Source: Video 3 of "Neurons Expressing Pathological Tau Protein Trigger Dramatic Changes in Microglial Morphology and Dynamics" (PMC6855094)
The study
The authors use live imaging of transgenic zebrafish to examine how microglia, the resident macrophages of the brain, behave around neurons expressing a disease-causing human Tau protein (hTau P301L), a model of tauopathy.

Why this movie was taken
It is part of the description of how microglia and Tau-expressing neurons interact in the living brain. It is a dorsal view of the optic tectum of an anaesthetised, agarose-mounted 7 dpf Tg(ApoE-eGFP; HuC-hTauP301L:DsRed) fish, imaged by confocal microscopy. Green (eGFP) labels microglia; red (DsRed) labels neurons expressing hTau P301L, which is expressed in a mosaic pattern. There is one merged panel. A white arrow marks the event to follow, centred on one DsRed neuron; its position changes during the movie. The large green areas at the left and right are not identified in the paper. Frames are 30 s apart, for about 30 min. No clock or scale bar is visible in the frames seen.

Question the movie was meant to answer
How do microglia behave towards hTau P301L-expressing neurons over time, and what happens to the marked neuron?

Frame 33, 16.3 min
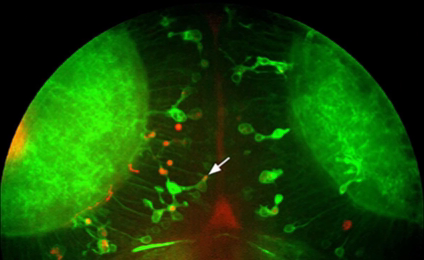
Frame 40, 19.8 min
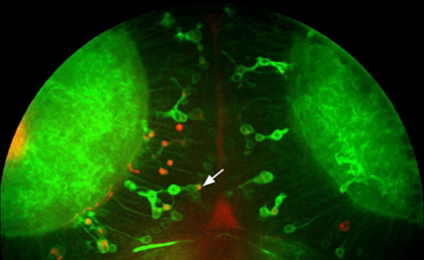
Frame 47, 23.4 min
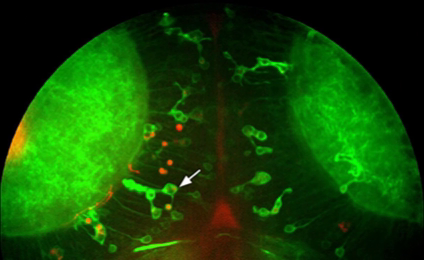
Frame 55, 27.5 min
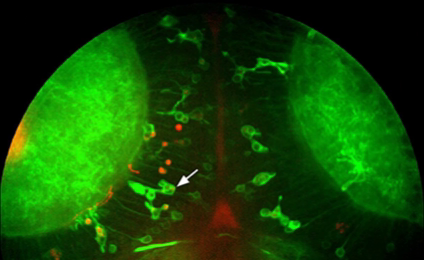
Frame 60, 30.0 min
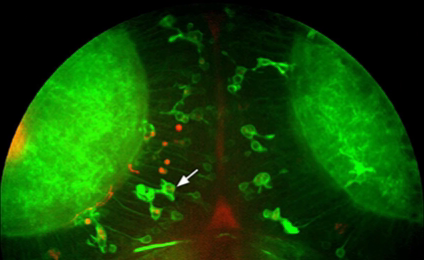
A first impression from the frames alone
One cargo appears suspended between two eGFP attachments, and moves only after one of them breaks. Frames: from about 19 min a thin curved eGFP thread runs from the engulfing microglia's medial compartment, later its body, to the caudal DsRed compartment, which is also attached to the caudal cell. The thread is gone by about 24 min. The compartment starts shifting toward the caudal cell by 27.5 min and sits inside it by 29.5 min. Inference: this resembles a tug-of-war or a shared cargo resolved by loss of one tether. The thread could be a microglia-to-microglia nanotube, or a retraction fibre of one branched cell. The movie shows no transfer. How two phagocytes settle ownership of one corpse is little described in living brain.

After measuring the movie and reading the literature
Swallowed neuron fragment pulled in along a branch
In one event in one fish, a red neuron fragment on a green microglial branch lost a thin second strand and was later drawn into a microglial body, but it had already moved while the strand was attached and did not jump when the strand went, so a tug-of-war between two cells is not shown.

The decisive tests, separately coloured microglia, depth data and cutting the strand, cannot be run here. What follows is one cargo in one fish.

A DsRed compartment sits on a green branch near the caudal body, with a green rim and a bridge to that body from the first frame. It was probably already enwrapped (inference). About frame 25 a thick process from a new rostral green mass lies over it; by frame 35 this has thinned to a strand. The strand is real, 10-26 grey levels above its flanks in frames 35-41, patchy later, and lost in frame 48 with a stub on the cargo. A faint strand returns in frame 51, so part of the loss could be focus or dimming. By frame 59 the cargo is in the caudal body.

The claimed rule, movement only after one attachment breaks, is wrong for this event. With the strand attached the cargo moved 6.1 px toward the caudal body, then crept back. At loss it moved 0.09 px, and the final pull came 2.5-3.5 minutes later. Neither field nor neighbouring soma moved by more than 0.3 px. Yet some evidence runs the other way: approach was faster after loss, at least 2 px in 5 of 8 overlapping windows against 5 of 18 while attached and 0 of 16 before contact. Order and speed are seen; release from tension is untested.

Whether one or two microglia are involved is also open. Caudal green area fell from 468 to 257 px as rostral area rose from 119 to 426, and a lateral bridge then joined the bodies. But a negative control spoils the bridge as proof: in frame 40 a plainly separate soma appeared better joined (102) than the caudal body (96), though 5 of 7 frames clearly exceeded both controls. Total green area also grew. Weak red signal in the strand cannot be separated from spill-over. I put one branched unit at about 50% and two touching microglia without a shown contest at 32%.

No other movie repeats it, but only two of five could have shown it. The source's Figure 3B includes the event unremarked; its text describes one microglial cell drawing in another neuron. Branch-based engulfment is known in zebrafish microglia, and tug-of-war between Müller glia has been filmed. What remains is a single unremarked retrieval, suggestive but ordinary.

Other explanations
(a) Two microglia touch one corpse, the caudal one enwrapping it first, and the second withdraws without measurable pulling (about 32%). For: two green bodies before frame 22; part of the rostral mass appears near the medial compartment; the projection control leaves cell number open. Against: early envelopment and coupled area changes favour, but do not prove, one unit.
(b) Tug-of-war released by strand loss (about 7%). For: complete retrieval follows loss; approach is faster afterwards (5 of 8 windows against 5 of 18 attached); small medial or rostral shifts of about 1.9 px in frames 25-28 and 40-47. Against: 6.1 px moved before loss, 0.09 px at loss, 2.5-3.5 min delay, one event. Slow damped tissue could mask recoil at 30 s sampling.
(c) Nanotube or shared cargo (about 3%). For: red excess in the strand is 0.8-19.2 grey levels over flanks in frames 36-48, not zero. Against: the thick process in frames 27-30 gives 13-20 and bleed-through or colour compression would do the same, so red material cannot be told from spill-over; the strand is a remnant of a thick process.
(d) Overlap in projection, or a focus change mimicking loss (about 8%). For: no z data, patchiness in frames 42-46, flicker in frame 51. Against: stub on cargo in frame 48.

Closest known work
Nearest for the tug-of-war idea: PMC10820749 (opened, passages). In zebrafish retina at least two Müller glia reach for one target with apparent 'wrestling' or 'tug-o'-war', with lateral passing, and hand-over from Müller glia to microglia. Same: live two-phagocyte contest over a corpse. Differs: Müller glia and retina; phagocyte identity marked. Left as new only if proven: two microglia in tectum contesting one Tau-neuron corpse.

Nearest for the favoured reading: PMC9674339 (opened, passages). Zebrafish microglia use thick microtubule branches for phagocytosis, with thin non-phagocytic filopodia. Differs: no two-attachment cargo found in passages read. Little is left as new.

PMC8527836 (opened, passages): microglia share alpha-synuclein through F-actin connections. Differs: fibrils and donor-acceptor cultures; no transfer is shown here.

PMC6855094 (source, opened). PMC4553390 (search result only): live microglial engulfment in zebrafish spinal cord.

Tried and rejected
Movement only after the break: rejected, 6.1 px before it. Immediate recoil: not seen, 0.09 px, but 30 s sampling limits the test. Drift or local tissue motion: rejected, <=0.2 and <=0.3 px. Continuity as proof of one cell: failed its negative control in 1 of 7 frames and was marginal in another. Green conservation: inconclusive, total area rises. 'No red in the strand', as I first wrote: withdrawn; a weak excess is present and not separable from spill-over. Windowed speed: partly favours the first reader. Red loss as digestion: dropped, control spots fade too.

